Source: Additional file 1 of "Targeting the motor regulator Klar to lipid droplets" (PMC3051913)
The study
Klar is a Drosophila protein that regulates motor-driven transport and is found at different places in different tissues. The authors use a mutant allele and a GFP fusion, in embryos, ovaries and other tissues, to test what the LD domain, the C-terminal region unique to the Klar β isoform, contributes to where the protein goes and what it does.

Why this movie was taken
It is part of the description of GFP-LD (GFP fused to the LD domain) in living early embryos. The fusion is expressed in the female germ line of the mother with a Gal4 driver. Green is GFP-LD fluorescence. Single panel, live confocal imaging, 2.5 images per second (0.4 s apart); 100 frames make about 40 s. Playback is 12 frames per second. Scale bar 7.5 µm, seen in the first frame but not the last. The caption does not give the exact genotype, embryonic stage or orientation. Additional file 2 has the same title but a different imaging rate.

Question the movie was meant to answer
Where is the GFP-LD signal in the living embryo, and how does it behave over time?

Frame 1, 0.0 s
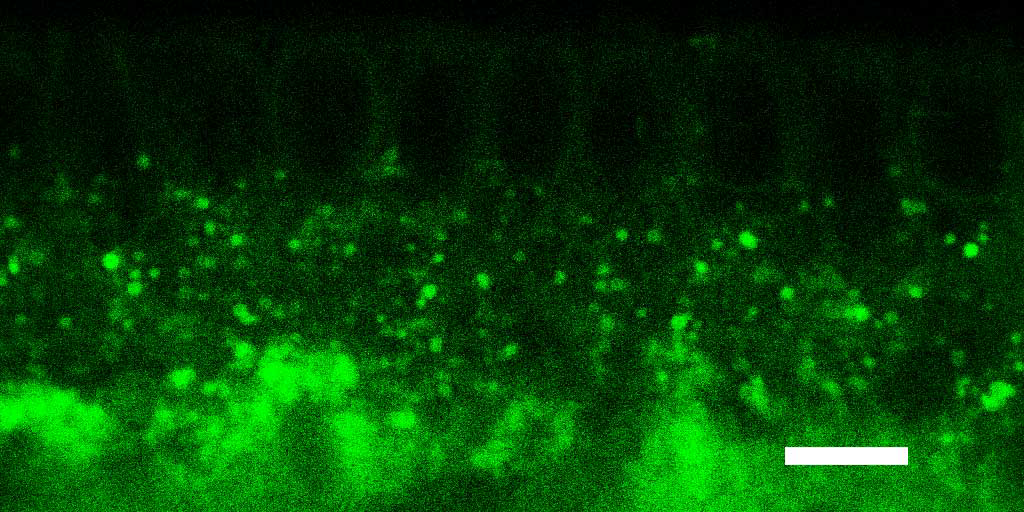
This is the periphery of an early *Drosophila* embryo, where one layer of nuclei lies beneath the surface and yolk fills the interior. From other work, the mother loads the egg with lipid droplets, fat stores coated with proteins. Kinesin-1 carries them along microtubules toward plus ends, deep in the embryo, while cytoplasmic dynein carries them toward minus ends near the surface. Each droplet reverses often, and Klar helps set the balance, so the population can shift inward or outward. GFP-LD carries only Klar β's C-terminal domain, so the movie asks whether that piece alone finds droplets, and whether the labelled particles move like them.

Dark, slightly elongated nuclei about 5 µm wide stand side by side and exclude GFP-LD, which fits cycle 14, probably during cellularization, though no membrane marker confirms it. Below them, GFP-LD concentrates in many separate spots, roughly 0.5–1 µm across, over a weak cytoplasmic haze, as expected for a protein bound to droplets; without a lipid dye, that identity is an inference. Few spots lie among the nuclei, so the carriers are mostly basal. The large bright masses deeper in could be crowded droplets, yolk autofluorescence or both. One frame cannot show motion.

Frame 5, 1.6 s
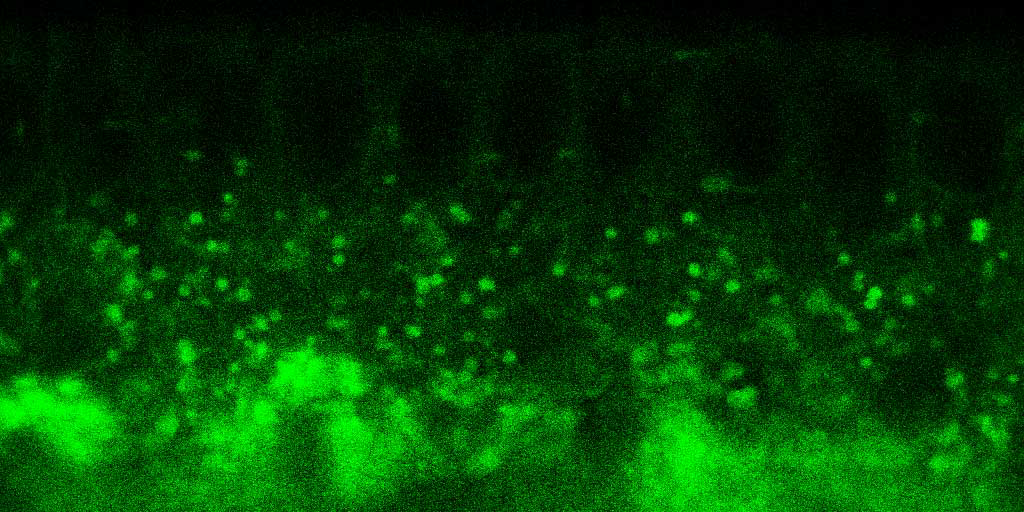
The GFP-LD particles are moving individually, as cargoes carried by motors would, with no sign of being swept along together. Over 0.8 s, one bright particle advances about 1 µm toward the nuclei, then nearly stops, while particles close by hardly move. Elsewhere, an elongated spot seems to separate into two, one heading toward the nuclei and the other toward the yolk, although 0.4 s between images leaves their identities uncertain. The nuclei and deep masses keep their places, so drift of the embryo or bulk flow of cytoplasm is an unlikely cause.

Microtubules here are known to point their minus ends toward the surface, so the apical run probably reflects dynein and basal travel kinesin-1; neither motor is labelled. Runs broken by pauses fit lipid droplets, strengthening the earlier identification without proving it. So soon, these opposing movements show no net shift of the population. Some spots that vanish may simply have left the optical section.

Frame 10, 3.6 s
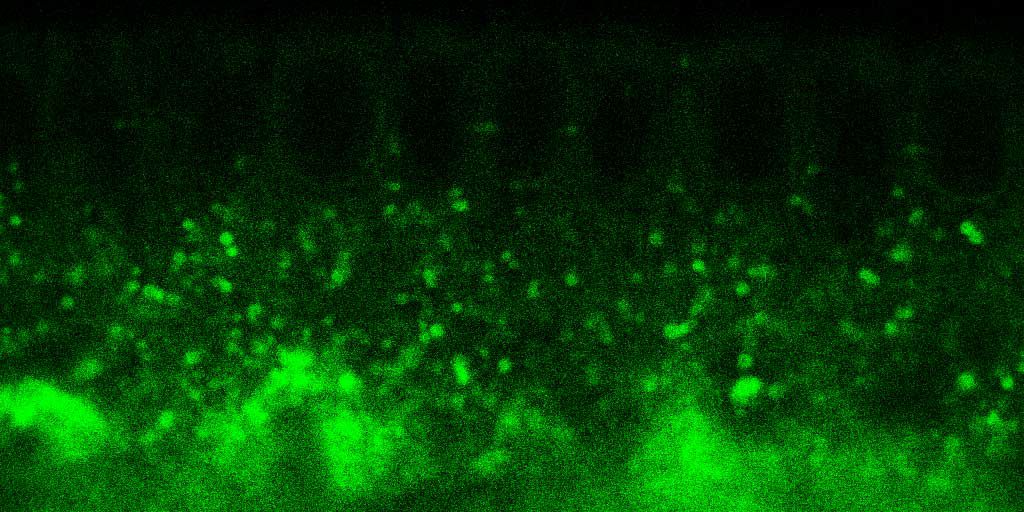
GFP-LD particles keep running and pausing independently, so whatever decides between movement and rest acts on each cargo. Below the nuclei, one bright particle moves about 1–1.5 µm toward the surface within 0.8 s, then holds its place, while a neighbour just apical to it barely shifts. Two faint particles in the cytoplasm between nuclei also climb apically by about 1.5 µm over the 2 s. The nuclei and deep bright masses stay put, so the whole embryo is not shifting. Dynein probably drives these apical runs; local cytoplasmic flow remains possible for the faint pair.

Another spot elongates and then resolves into two touching particles. This looks more like separate droplets meeting or passing than one droplet dividing, and the earlier apparent separation may have the same cause.

GFP-LD stays in spots during travel, as expected if the LD domain remains bound to its cargo. Most particles are still basal to the nuclei, with no clear net shift.

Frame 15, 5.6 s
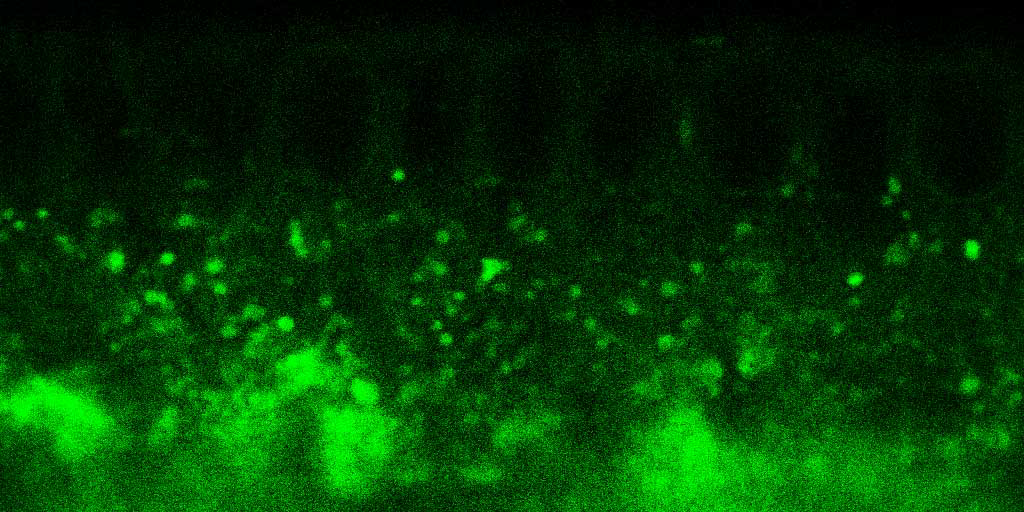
Cargo now travels along the narrow cytoplasm between nuclei, in both directions. In one gap, a faint GFP-LD particle starts just below the nuclei and climbs about 3 µm in 2 s, advancing in nearly every image; in the next gap another climbs about as far by 5.2 s, then stalls. Two neighbouring climbs could share a local apical flow. In a third gap, however, one particle descends about 4 µm while another close by climbs nearly 2 µm by 5.2 s, and such crossing traffic favours separate motors, dynein outward and kinesin-1 inward. Speeds of 1.5–2 µm/s are fast for droplet runs reported elsewhere, so a flow contribution or a different carrier stays open.

Basal to the nuclei, two bright particles each travel roughly 2 µm apically in the last 0.8 s. A touching pair becomes one compact spot, probably by overlapping.

Just above the yolk, a bright clump turns into a ragged ring and then fades. This suggests clustered droplets, perhaps around an unlabelled body, dispersing or leaving focus. Most particles remain basal, so these runs do not yet show a population shift.

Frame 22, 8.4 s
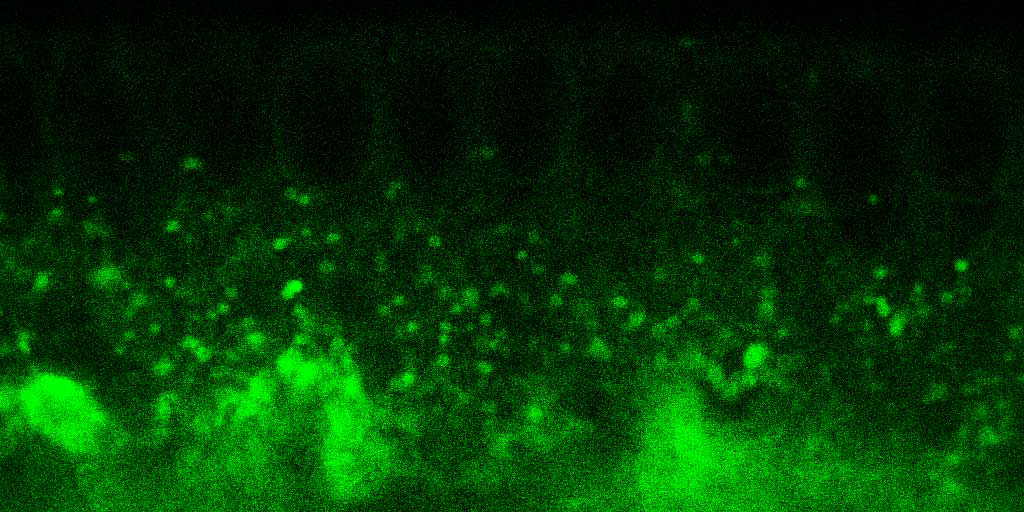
The system now shows clear inward transport. A bright GFP-LD particle that begins just below the nuclei travels about 7 µm toward the yolk in 2.8 s, advancing in every image, if it is the same particle throughout. Another bright particle a few micrometres to its side drifts only about 1 µm, so the run is cargo-specific rather than a shared flow. Kinesin-1 probably powers it, though about 2.6 µm/s is fast for droplet runs reported elsewhere. GFP-LD stays concentrated in the moving spot, which argues that the LD domain holds on during both directions of travel.

Just above the yolk, GFP-LD again outlines a dark body, first as a crescent and then as a broken ring with one bright particle. The earlier fading was therefore probably loss of focus or rearrangement, not lasting dispersal. Droplets packed around an unlabelled inclusion would explain it. Yolk vesicles are a poor fit if they autofluoresce, as reported elsewhere (PMC10449164), so the body's identity stays open.

Most particles remain below the nuclei, with no clear net shift.

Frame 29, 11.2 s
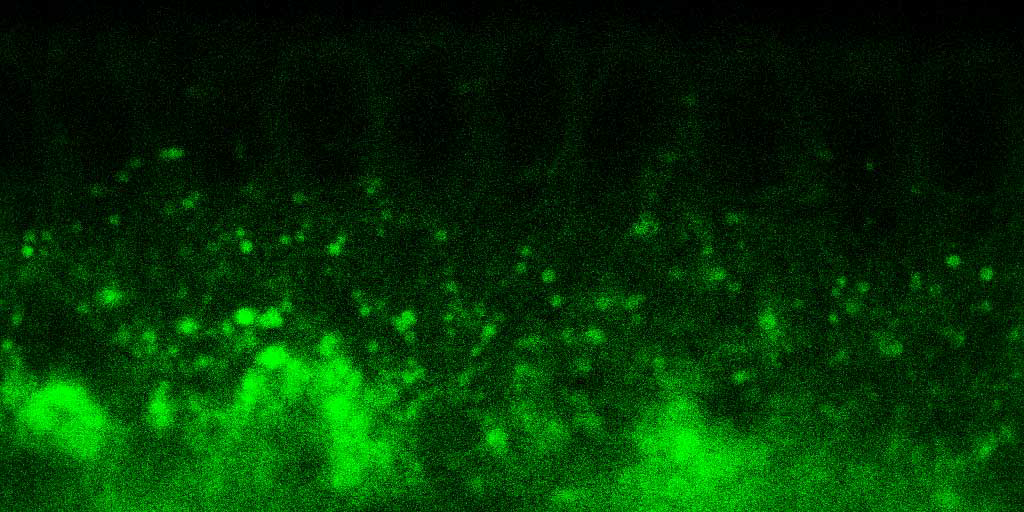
Cargo movement is still decided particle by particle, and this interval catches runs in both directions that end in stops. One bright GFP-LD particle moves about 2 µm toward the yolk in 1.2 s, then halts short of a deep mass and gathers with other spots into two bright clumps. Kinesin-1 probably drove the run; crowding, motor detachment or opposing dynein could each explain the halt.

Meanwhile another bright particle climbs 2–3 µm toward the nuclei, holds its place for over a second, then apparently advances about 2 µm more in the last 0.4 s, dimming as if leaving focus. This stop-and-go travel fits dynein-driven droplets. A particle at the base of the nuclei also appears to switch direction, though its identity across images is less secure.

The GFP-LD crescent above the yolk breaks up within 0.4 s, so its packing or focal position is unstable. The deep masses stay put, and the population shows no clear net shift.

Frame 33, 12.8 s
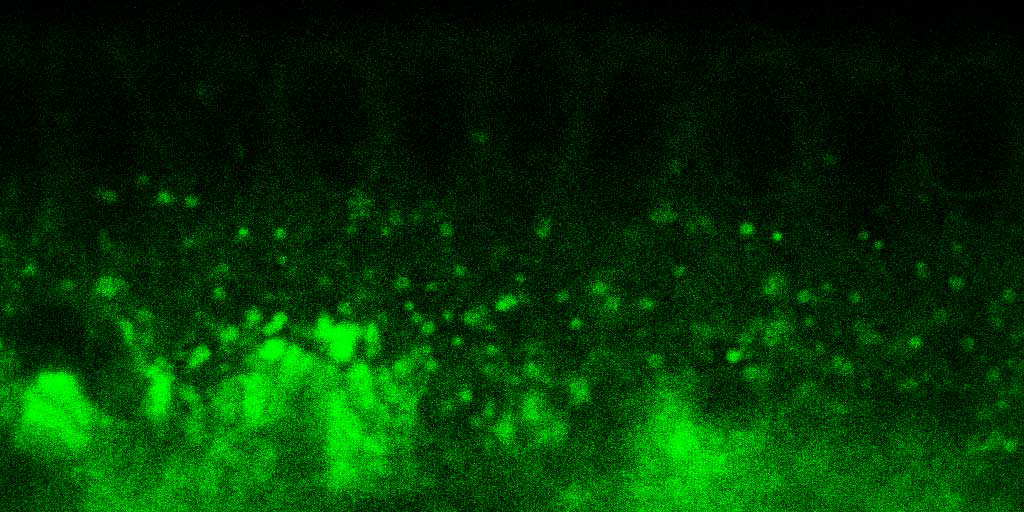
Cargo in the cytoplasm between and just below the nuclei now travels inward as well as outward, so the crowded nuclear layer is not one-way. A faint GFP-LD particle between two nuclei seems to descend 3–4 µm in 1.6 s, and a brighter one at the nuclear base descends nearly 3 µm while a neighbour holds still after 12.0 s. Kinesin-1 probably drives these inward runs. Another particle stalls for 0.4 s, then climbs 2–3 µm and blurs, as if leaving focus, consistent with dynein taking over.

Near the yolk, one end of a deep mass becomes a compact bright clump between 12.0 and 12.4 s and stays so. Droplets may be gathering, or a packed cluster may be entering the optical section. The two earlier clumps do not fuse; they break into smaller, elongated spots, which fits loose association. GFP-LD also borders dark bodies more clearly, unlabelled inclusions that exclude it and whose identity the movie does not report. The population shows no clear net shift.

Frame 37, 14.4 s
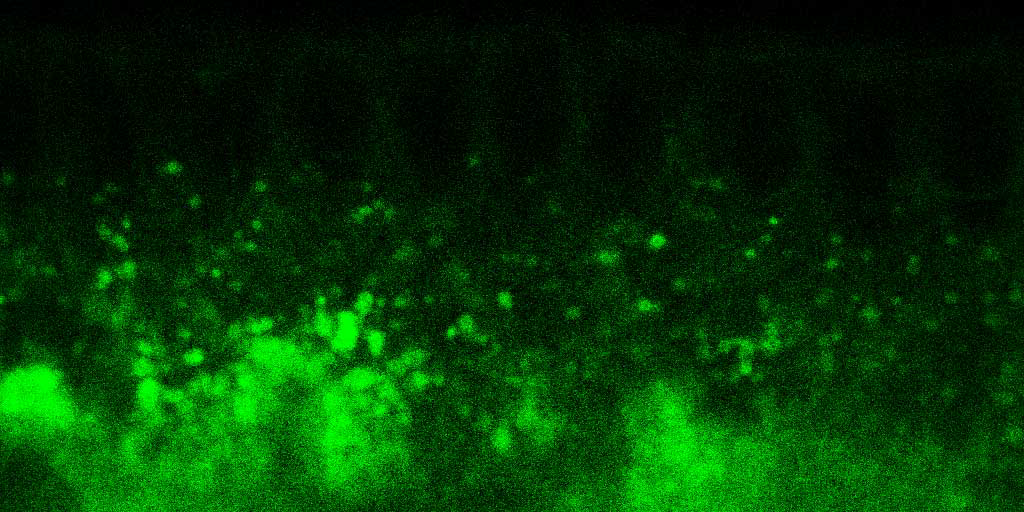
The system keeps moving cargo both ways at once, and part of the yolk region now shifts too. A faint GFP-LD particle between two nuclei, probably the one descending earlier, goes about 1.5 µm deeper over 1.6 s. At the base of a nucleus several cells away, a brighter particle climbs nearly 2 µm with a brief pause. Kinesin-1 and dynein probably drive these two.

One deep mass slides sideways by about 1.5 µm while the other large masses hardly move, so the earlier picture of fixed masses no longer holds everywhere. The bright column beside it shifts the same way by less, suggesting local flow or yolk rearrangement. An elongated spot at the edge of the neighbouring dark body rises 2–3 µm in 0.8 s, so motor transport and flow could both contribute there.

A bright clump atop the central mass loosens into separate spots, which favours clustered droplets over fusion. The population shows no clear net shift.

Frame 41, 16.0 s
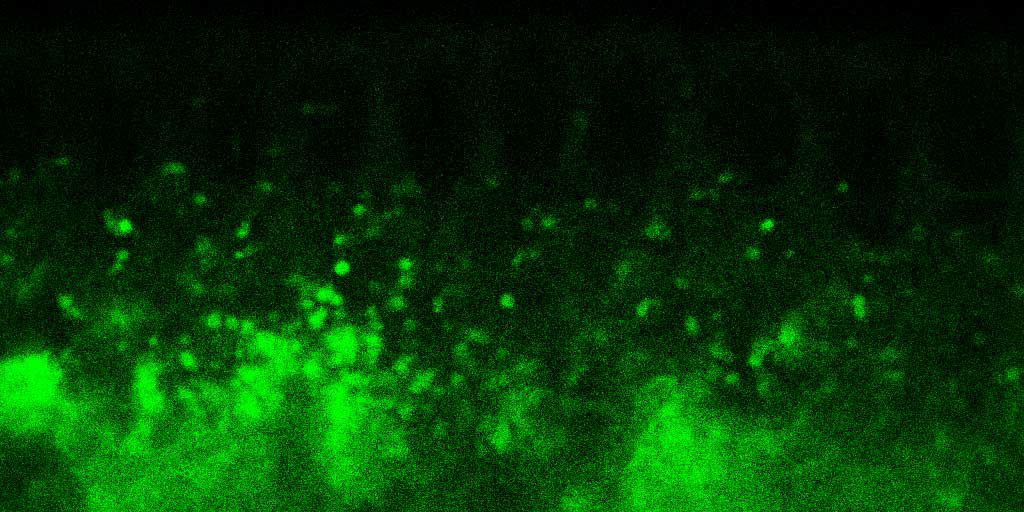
Droplet clusters are loosening while individual cargoes switch between resting and moving. Atop the central deep mass, GFP-LD clumps resolve into several discrete spots over 1.6 s. In the last 0.4 s a compact bright particle appears 1–2 µm above them, either released by a fast, probably dynein-driven run or brought into focus. This strengthens the view that clumps are loosely packed droplets. The reverse may occur beside the dark body near the yolk, where scattered spots condense into a diagonal chain with two bright clumps along its edge.

Meanwhile, one bright particle midway between nuclei and yolk barely moves, so rest can last at least 1.6 s while others travel, perhaps through balanced or detached motors. Another bright particle dims almost in place within 0.4 s, more likely leaving the optical section than losing GFP-LD. A faint streak between nuclei climbs over 1 µm. The earlier sideways slide of the deep mass does not continue, arguing against sustained flow. The population shows no clear net shift.

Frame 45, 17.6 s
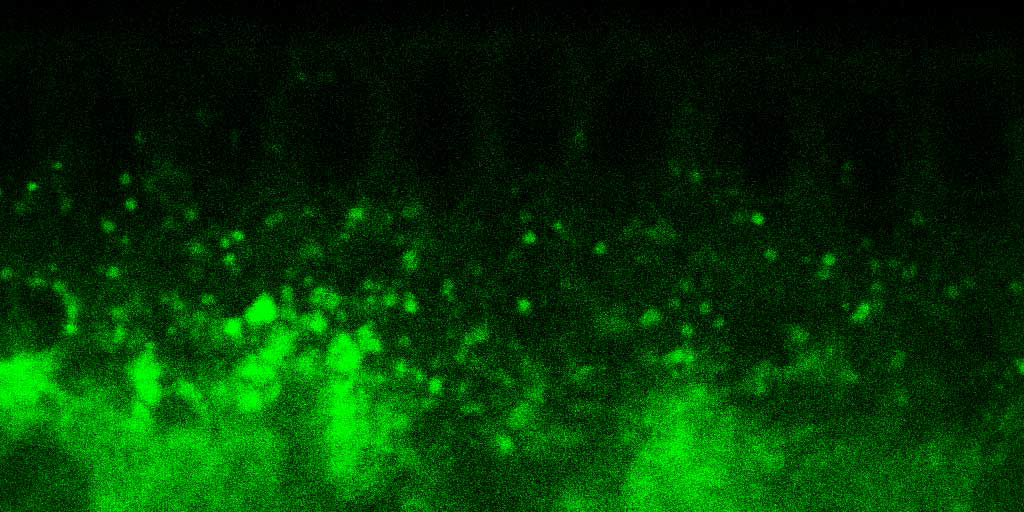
Part of a packed cluster now leaves the deep mass toward the surface. From 16.4 s, a compact GFP-LD clump sharpens at the top of the central mass, rises about 1.5–2 µm by 17.6 s and separates from the material below. A bright spot beside it keeps its place, which argues against shared flow. Several droplets may be held together and pulled by dynein, though shifting packing or focus could contribute. Unlike earlier clumps, this one stays cohesive, so clusters do not always loosen.

Below the nuclei, a close pair of particles also climbs 1–1.5 µm in 0.8 s, while the bright particle resting midway to the yolk drifts only about 1 µm, mostly sideways.

The compact particle that appeared above the mass at 16.0 s vanishes by 16.4 s, so it may only have crossed the optical section. The chain near the yolk loses its bright clumps, while spots outline another dark body. The population shows no clear net shift.

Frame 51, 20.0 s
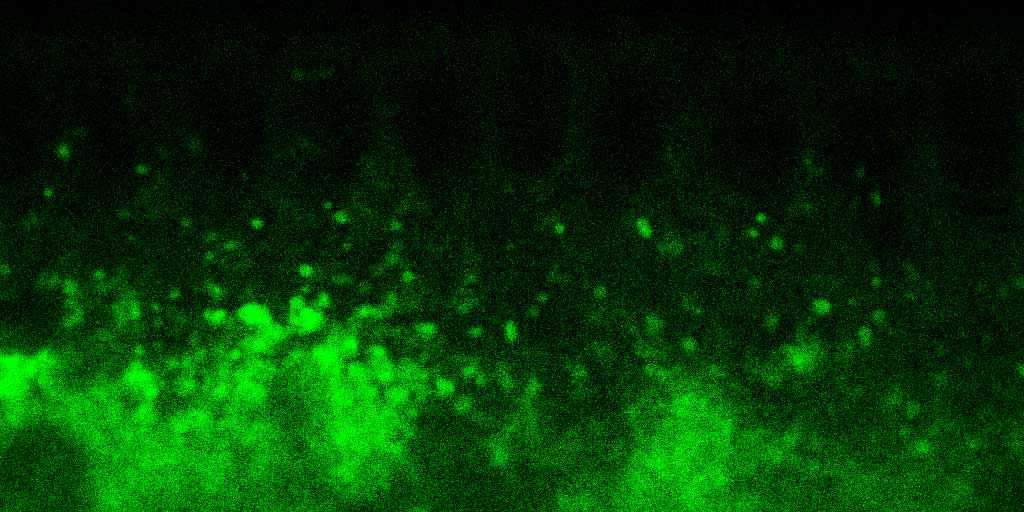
The packed cluster that had risen from the deep mass stops, so its departure was not sustained. It stays within about 1 µm of its 17.6 s position, flattens, and by 20.0 s touches bright material below again. Opposed motors, tethering or crowding could hold it there. Beside it, GFP-LD spots gather into a second clump, most clearly after 18.8 s, while the top of the central column spreads into distinct spots. Probably, droplets are being repacked locally, with some focus change contributing.

Single cargoes still act independently. Below the nuclei, one bright particle appears to move about 2 µm inward between 18.0 and 19.6 s, and the long-resting particle midway to the yolk descends more than 1 µm, mostly after 18.8 s, so its rest was reversible. Kinesin-1 could drive both. A close pair separates; one member then holds still for over a second.

The GFP-LD arc around a dark body near the yolk breaks up. The population shows no clear net shift.

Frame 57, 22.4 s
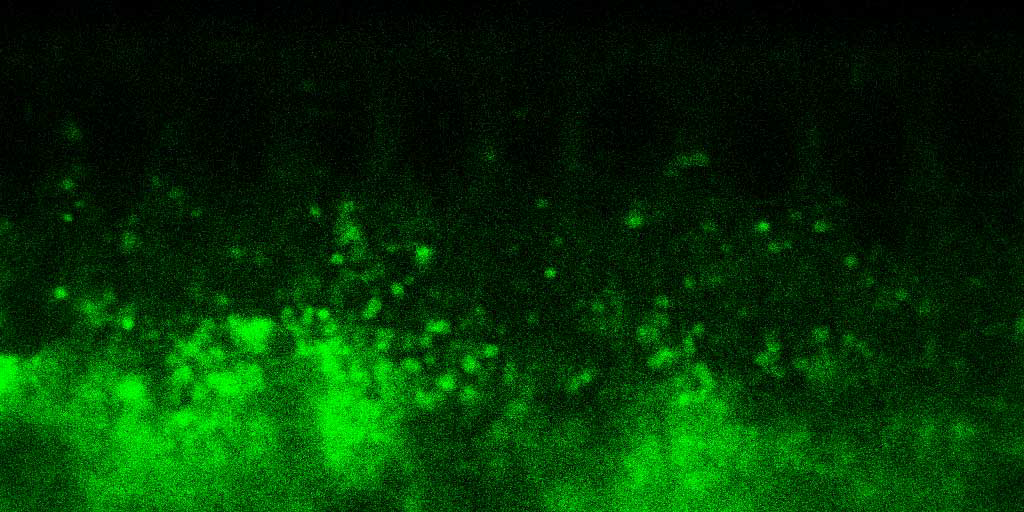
The droplet-rich zone above the yolk repacks again, and two adjacent clumps behave differently. The GFP-LD clump atop the central column splits after 20.4 s into two stacked pieces, then by 22.0 s into several small, discrete spots, while the clump beside it stays compact within about 1 µm. This supports loosely held groups of droplets with differing cohesion rather than fusion, though some pieces may have left focus. A bright particle just above the splitting clump at 21.6 s could be a droplet released outward, but its origin is uncertain. Closer to the nuclei, a loose group forms around an existing particle, probably by gathering or entering focus.

Single cargoes still alternate rest and travel. One bright particle below the nuclei hardly moves for the full 2.4 s, while another a few micrometres away appears to descend about 3 µm by 21.6 s, then stops, as if a kinesin-1 run had ended. Elsewhere one climbs nearly 2 µm in 0.8 s, probably by dynein. The population shows no clear net shift.

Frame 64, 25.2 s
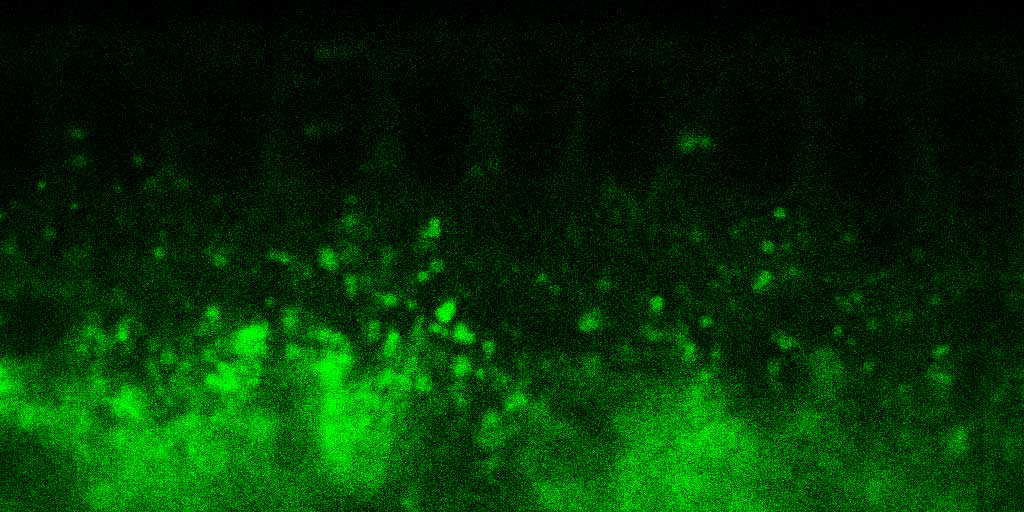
Outward transport moves both a large cargo and a smaller one here, and each run ends in a stop. Beside the central deep mass, a bright GFP-LD clump climbs roughly 3 µm in 0.8 s after 24.0 s, moving slightly sideways, then holds. It looks stretched at 24.4 s and compact again by 24.8 s, as expected if it moved during the scan, though two overlapping droplets could look similar. Nearer the nuclei, another particle rises about 2 µm by 24.0 s, then stays near that level. Dynein probably drives both, because the large clump beside the mass barely shifts.

Between nuclei, an elongated spot steps over 1 µm outward between 22.8 and 23.2 s, then rests for 2 s, so cargo also pauses within the nuclear layer. A small basal particle appears to go about 1.5 µm inward by 23.2 s, then stalls and dims.

The loose group formed earlier below the nuclei breaks into separate spots after 24.4 s, again favouring temporary association. The population shows no clear net shift.

